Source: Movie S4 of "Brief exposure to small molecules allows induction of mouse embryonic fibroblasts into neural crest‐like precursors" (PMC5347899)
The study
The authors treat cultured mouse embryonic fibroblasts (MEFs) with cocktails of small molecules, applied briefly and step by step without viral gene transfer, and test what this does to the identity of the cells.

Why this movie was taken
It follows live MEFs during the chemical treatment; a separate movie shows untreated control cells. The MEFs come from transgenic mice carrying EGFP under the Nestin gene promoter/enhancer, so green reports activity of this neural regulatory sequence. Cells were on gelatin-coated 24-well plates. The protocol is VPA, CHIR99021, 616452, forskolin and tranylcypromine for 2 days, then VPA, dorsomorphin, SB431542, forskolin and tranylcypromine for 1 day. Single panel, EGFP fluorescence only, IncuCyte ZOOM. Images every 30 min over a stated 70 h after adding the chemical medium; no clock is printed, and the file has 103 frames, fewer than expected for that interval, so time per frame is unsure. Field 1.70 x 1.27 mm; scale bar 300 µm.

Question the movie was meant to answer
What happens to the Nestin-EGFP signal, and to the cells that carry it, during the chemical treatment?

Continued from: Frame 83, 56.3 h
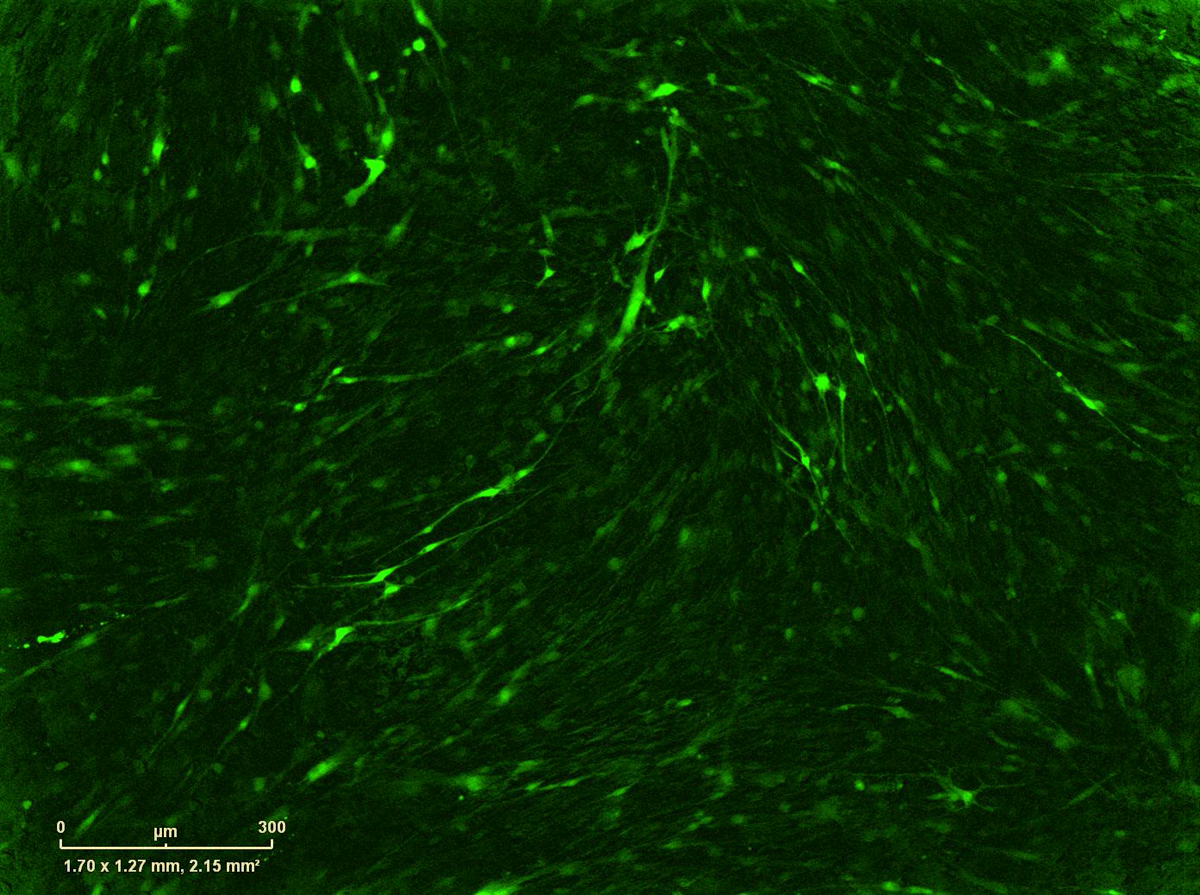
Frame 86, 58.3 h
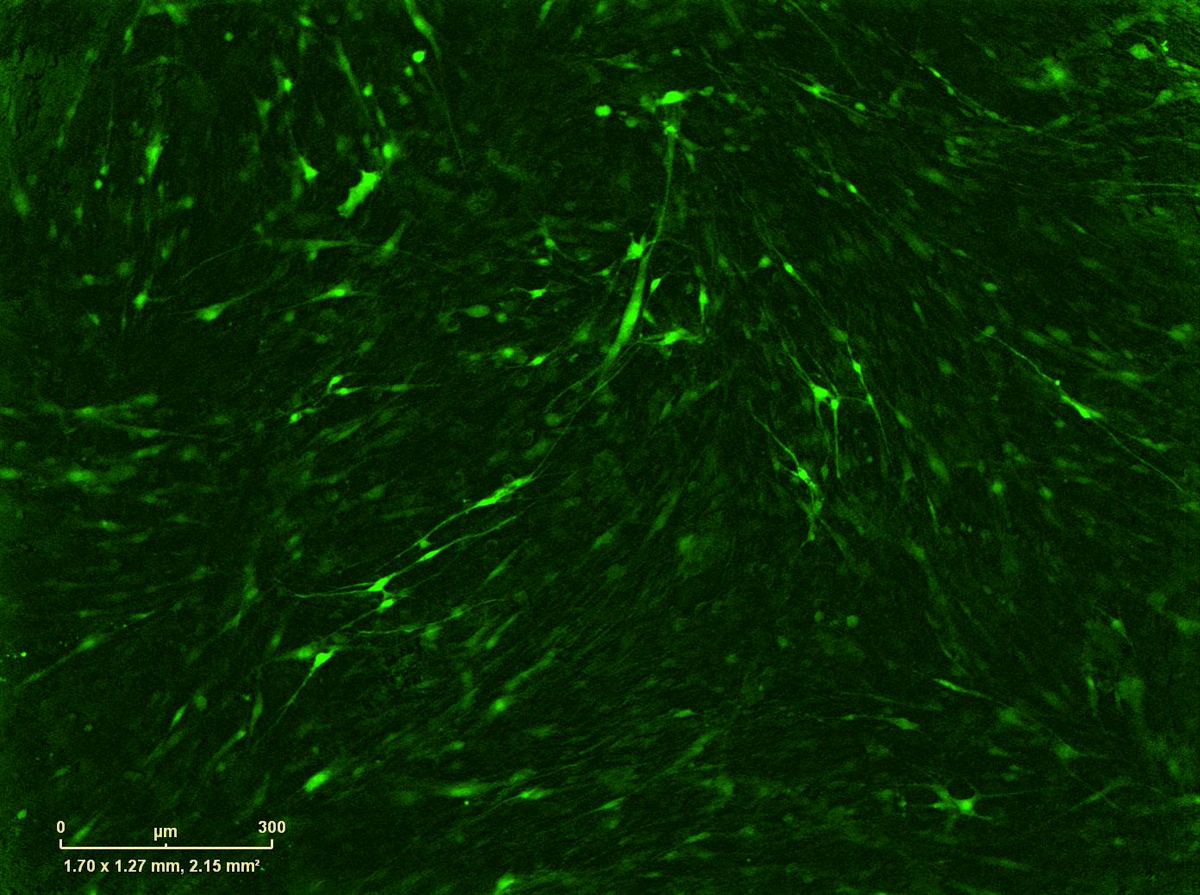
The EGFP-bright cells are still switching polarity and reshaping in place, with no new reporter switch-on evident. The lower-left wedge narrows, draws out a tail in the opposite direction, away from the field centre, by 57.0–57.6 h, and its body moves roughly 30 µm that way. Its long process toward the centre fades to a faint strand, possibly partly another cell's, so that arm was not a stable neurite either. The upper-left cell fills its arm into a blunt, ragged-edged body, probably as cytoplasm flows forward behind new protrusions, and the cell on the broad spindle's flank becomes spikier.

At the top, a dim spindle beside the bright cell rounds into a compact body by 58.3 h; mitotic entry, detachment or dying are all possible. A similar compact body appears at upper right within one interval, too fast for new EGFP synthesis. The remnant of the dead left-edge spindle has mostly gone after 57.6 h, presumably detached. The central chain and broad spindle persist.

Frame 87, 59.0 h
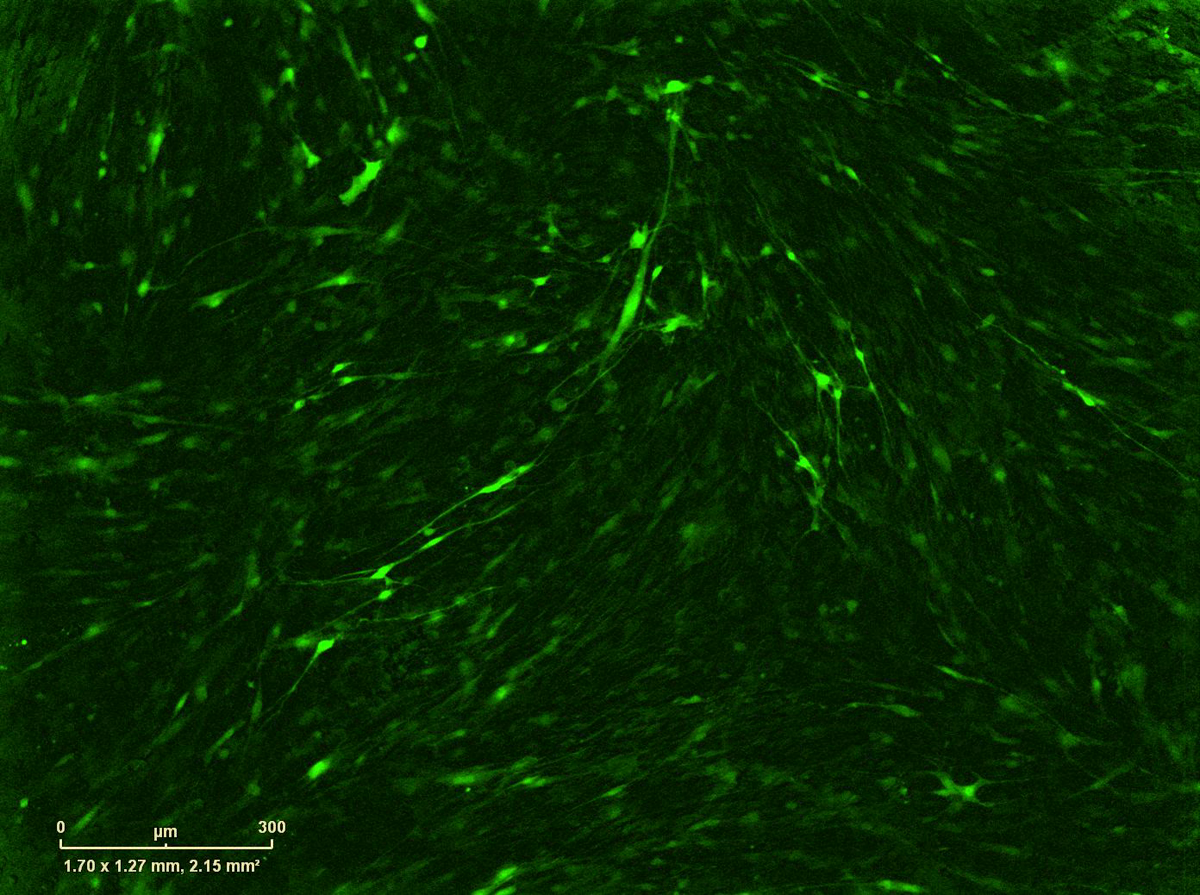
Brief rounding is proving reversible in some EGFP-carrying cells, and one of them has probably divided; again there is no new reporter switch-on. At the top, the compact body beside the bright cell is gone by 59.0 h, and two dim swellings lie on either side of where it was. A cell that rounds for only one interval and is replaced by two bodies suits mitosis with flattening daughters, so division is the likeliest reading here. Respreading or detachment exposing dim neighbours remains possible.

Left of the broad spindle, a dim oval cell seems to flatten into a long, fainter spindle, the reverse of brightening by rounding, so shape alone can alter apparent EGFP without promoter change. The compact body at upper right is also gone after a single interval. The small bright pieces beside it were there before it appeared, so they are older debris and do not show that it fragmented; it may have respread, divided or floated off.

The blunt upper-left cell, broad spindle and central chain essentially hold their shapes, so adhesion is stable; their common shift of roughly 15–18 µm is plate movement, not migration.

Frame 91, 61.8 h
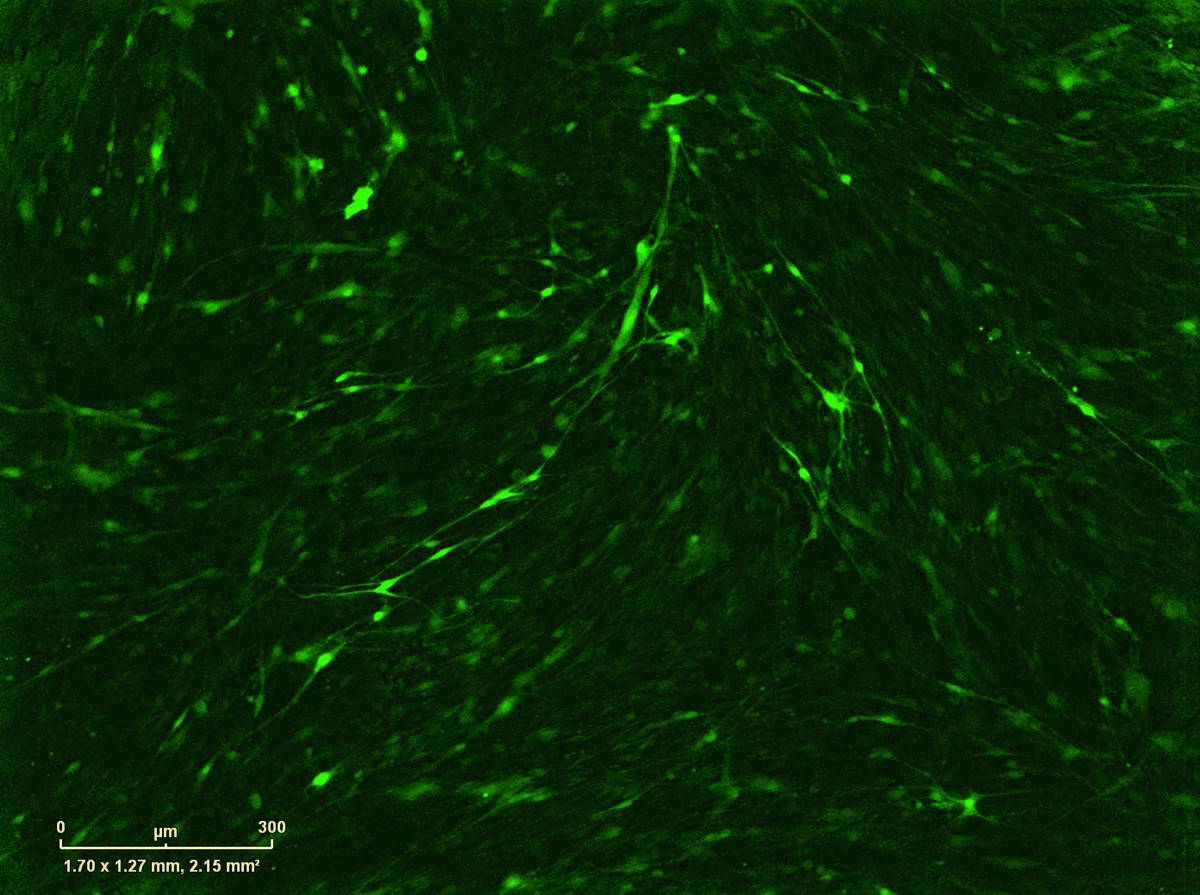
The EGFP-bright cells keep remodelling in place, and some now lose processes or contract, with no general reporter switch-on. The spindle at the right of the field keeps its compact body while its thin process toward the upper left breaks into a row of beads from about 60.4 h. That resembles local cytoskeletal collapse or early death more than orderly retraction. The blunt upper-left cell stays elongated until 61.1 h, then pulls into a shorter, irregular mass by 61.8 h. A small neighbour above it turns lumpy, so both may be stressed, although contraction can reverse.

By contrast, the spiky cell on the broad spindle's flank smooths by 60.4 h and tapers along the shaft, probably using it as a guide, and the lower-right star-shaped cell extends finer arms. Between the broad spindle and the central chain, a dim body brightens without moving as the strand through it becomes clearer. Compaction could explain this as well as added EGFP, and the strand does not show a neural connection.

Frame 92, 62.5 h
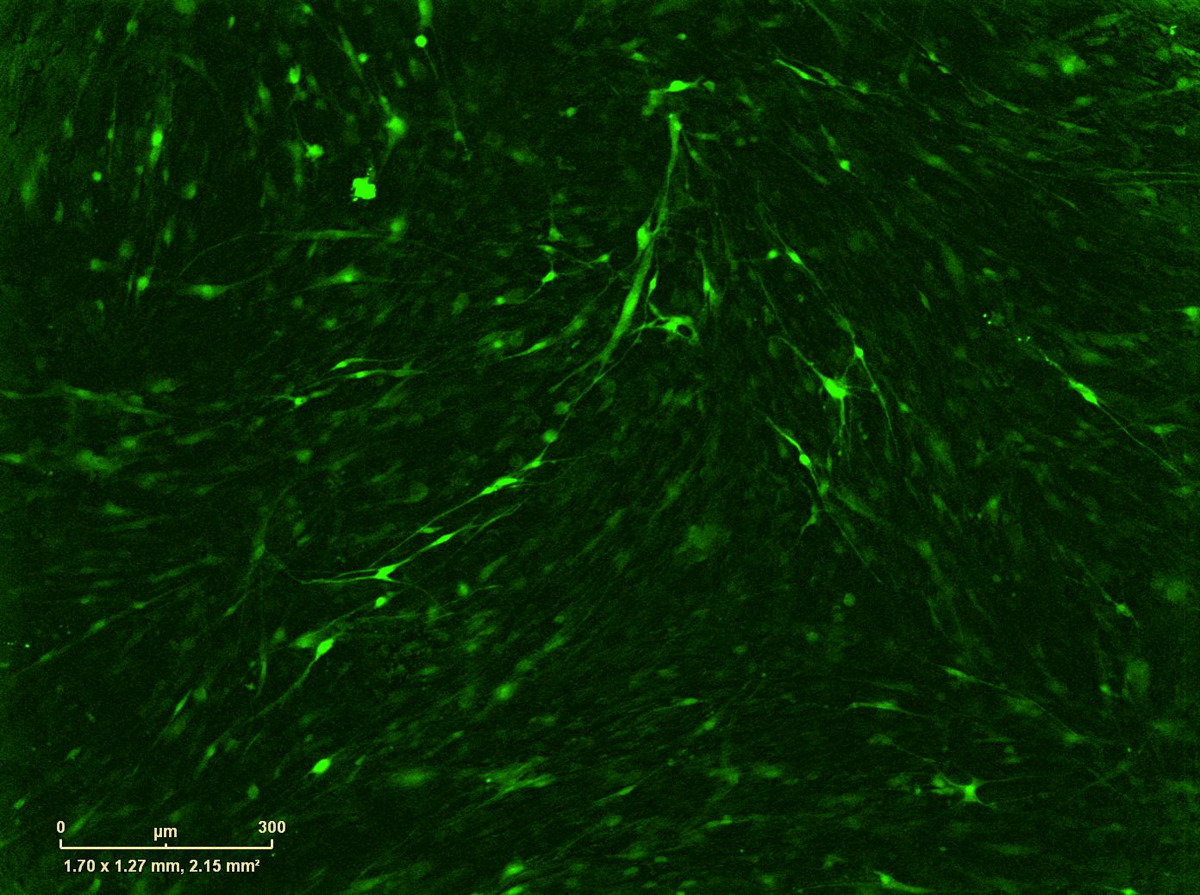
The bright upper-left cell now looks as if it is dying. The short, irregular mass it had formed draws in further to a compact body with a knobbly edge and small fragments around it, which suggests apoptotic contraction and blebbing. This makes the reversible contraction I allowed for at 61.8 h less likely, although the body has not yet broken up. Its earlier broad arm shows it was viable then, so spreading did not guarantee survival.

Most other EGFP-bright cells hold their shapes. The right-hand spindle keeps its body and opposite tail while the beads remain along the lost process, so that damage still looks local. Left of the broad spindle, a small compact cell extends tapered arms, and the branched cell at the spindle's flank shows a clearer loop, perhaps two protrusions curving around a neighbour. The central chain persists, and the field's common shift of about 17 µm is not migration. Again, no new cells clearly switch on Nestin-EGFP.

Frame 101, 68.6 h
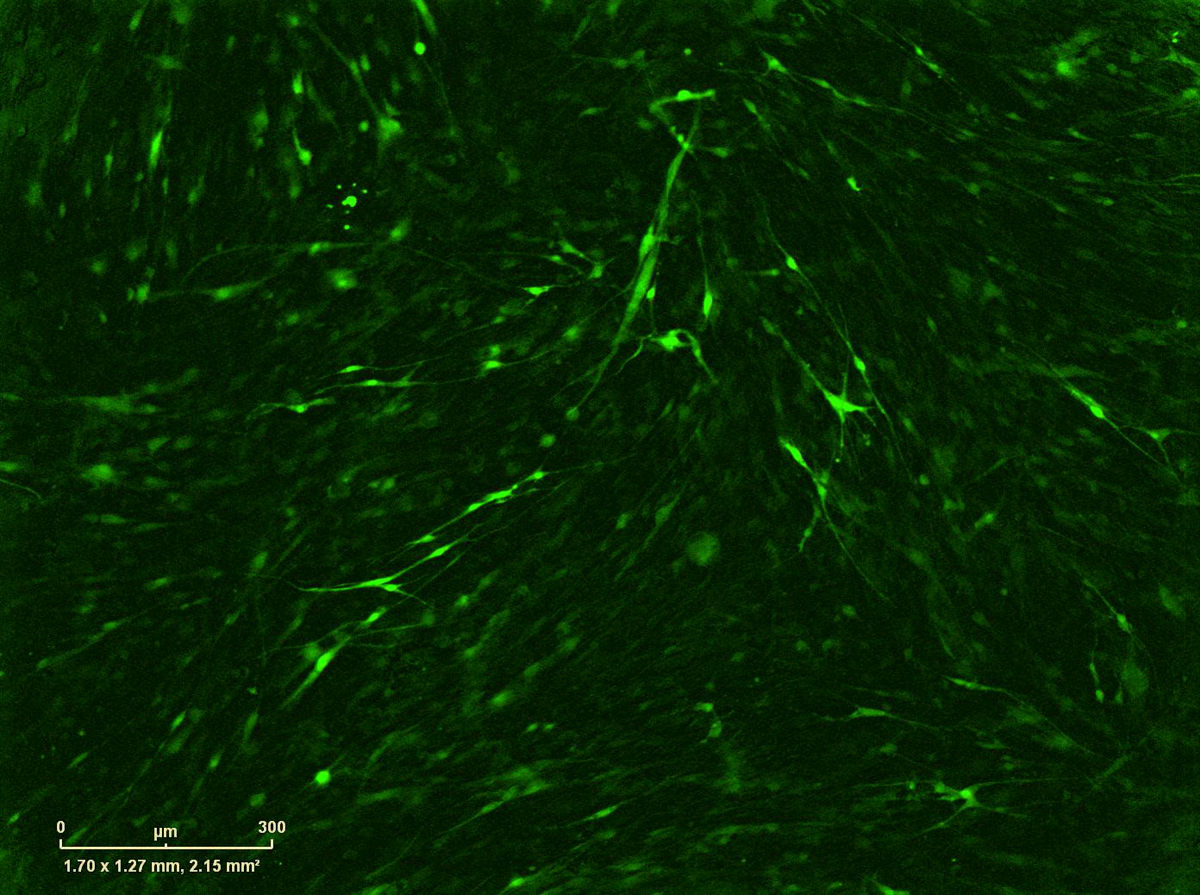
The EGFP-bright cells are still splitting between death and repolarisation, with no general reporter switch-on. The compact upper-left cell breaks up steadily after 63–64 h and is a scatter of small, separate bodies by 68.6 h, which confirms the apoptosis suspected at 62.5 h.

The right-hand spindle instead keeps its body and opposite tail, and has a thin process toward the upper left again as the beads disappear. Its damage was therefore probably local pruning, not the early death I considered at 61.8 h. The branched cell on the broad spindle's flank opens its loop by about 66 h and extends a hooked arm away from the shaft.

The strand between the broad spindle and the central chain fades and is lost by 68.6 h, leaving dim rounded bodies in the gap. It was thus a transient process or overlap, not a lasting neural connection. A cell left of the spindle looks brighter late on, but it also becomes more compact, so added Nestin-EGFP expression remains unproven.

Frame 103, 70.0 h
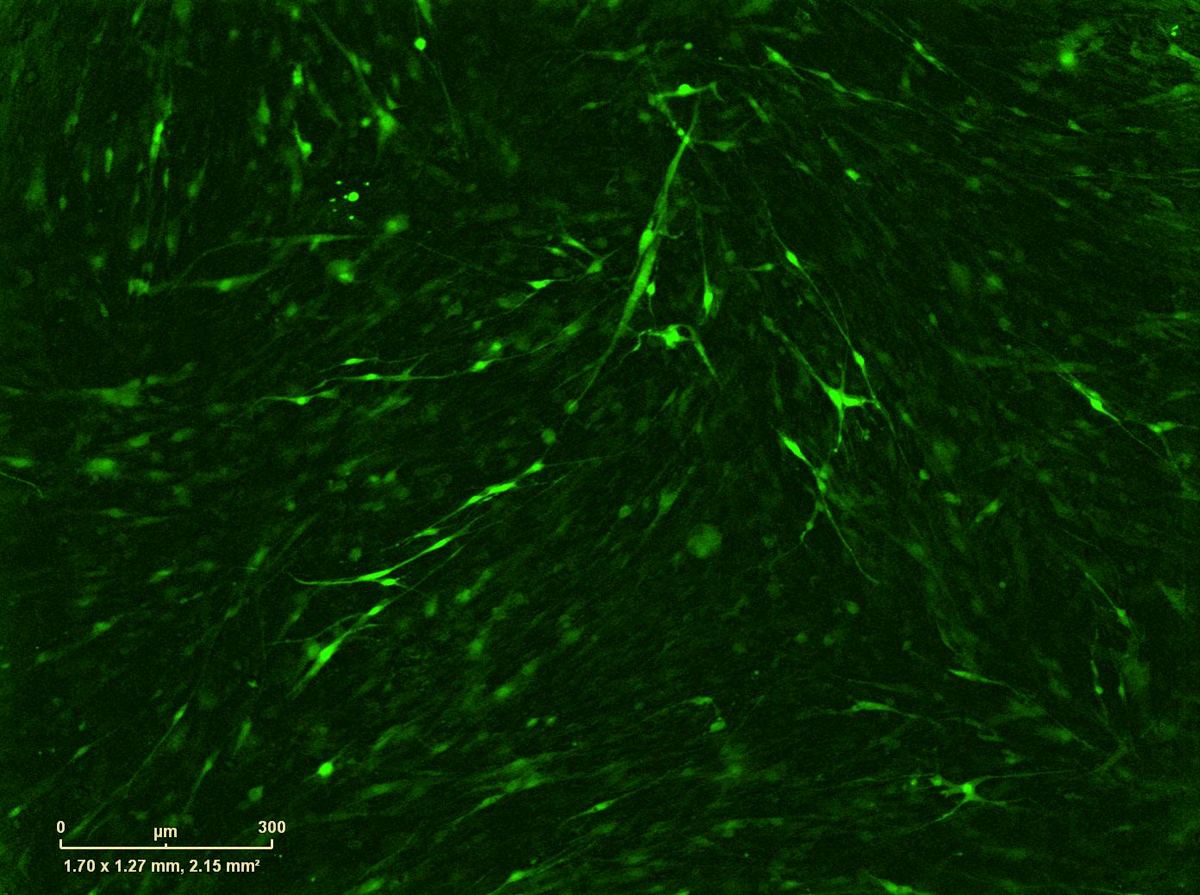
The EGFP-bright cells end the recording mostly adherent and quietly reshaping, with Nestin-EGFP activity holding at a raised plateau rather than still climbing. The central chain and broad spindle hold their places, and the flank cell keeps its hooked arm while its body turns spikier. Above the central chain, dim material changes from small lumps to an oval and back to a rounded pair by 70.0 h. Because lumps were there before, overlapping cells shifting is at least as likely as division.

Across the movie, bright bodies have gone from about 57 to about 175, with a peak near 227 at 51–53 h, and the total signal above background has roughly doubled. Existing carriers meanwhile migrated, changed polarity, and some died, so the increase came largely from cells that were dim at the start, as the broad spindle showed directly. Division of carriers can have added only part of it, since few clear divisions were seen. A field of untreated cells shows little such rise. The drugs therefore probably raise reporter activity, but whether through a neural program or a general release of the transgene is open. Some fine processes lasted for hours, yet many were withdrawn, and neural identity would need independent markers.

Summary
Embryonic fibroblasts form an aligned, crowded sheet in which a minority already drive EGFP from the Nestin promoter/enhancer at 0 h. Under the cocktails, which target chromatin repression, Wnt, cAMP and TGF-β/BMP signalling, Nestin-EGFP-bright bodies rise gradually: about 57 at 0 h, 90 at 6.2 h, 131 at 16.5 h, a pause near 140 around 25–32 h, 186 at 42.5 h, and a peak near 227 at 51–53 h, easing to about 175 at 70.0 h. Signal above background roughly doubles.

Meanwhile the original carriers migrate, round up, respread and reverse polarity; two spindles meet and part by 11.0 h. Some fragment or vanish (from about 12 h, again by 23.3 and 34.3 h), probably by apoptosis or detachment. At 46.7 h loosely attached cells and debris leave together, probably washed off at the planned medium swap. Afterwards the broad spindle and central chain persist to 70.0 h, fine processes become more conspicuous though many are withdrawn or redirected, and the upper-left cell dies at 62–68 h.

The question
Largely answered for the reporter. More cells become Nestin-EGFP-bright, beginning within hours and mostly before the medium swap. Three observations favour real EGFP gain: bright area and summed signal rise along with the count, which compaction would not give; the broad central spindle more than doubles its signal in place between about 19 and 36 h at a similar outline; and the untreated movie's count stays about 30–50 throughout. Cautions: this is one field per condition, the treated field started brighter, the untreated signal also drifts up late, the background jumps at 46.7 h, and division or immigration may add some cells. Carriers migrate, remodel and sometimes die. Neural conversion is not shown. In another chemical protocol, Nestin protein appeared in fibroblasts by day 4 (PMC6737087), so such a rise is plausible, but VPA can also reactivate a silenced GFP transgene (PMC8195432). Neural markers and endogenous Nestin are needed.

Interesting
1. The reporter rises gradually, with a pause near 25–32 h and a plateau after about 53 h. The first cocktail therefore probably does most of the work, with individual fibroblasts crossing a visible threshold at different times. Fairly sure of the rise, less of its cause; test by leaving out VPA or tranylcypromine, and by comparing with an unrelated silent reporter.

2. Thin processes are plastic, and a cell can lose one and survive. The lower-left wedge's arm lasted hours, then faded by 58.3 h as the cell drew out an opposite tail. The right-hand spindle's process, present from about 29 h, beaded at 60–62 h, yet the body persisted and a thin process was back by 68.6 h. This may be cAMP-relaxed fibroblast motility with local cytoskeletal collapse rather than neurite growth. Moderately sure; test by omitting forskolin, with TUBB3 staining, microtubule labels and a caspase reporter.

3. EGFP-bright cells line up in lasting streams, notably the central chain, which forms from dim spindles by about 25–30 h and lasts to 70 h. Guidance by aligned fibroblasts, clonal descent or locally shared induction could explain it. The alignment is clear, its cause uncertain; test with sparse lineage labels and patterned substrates.

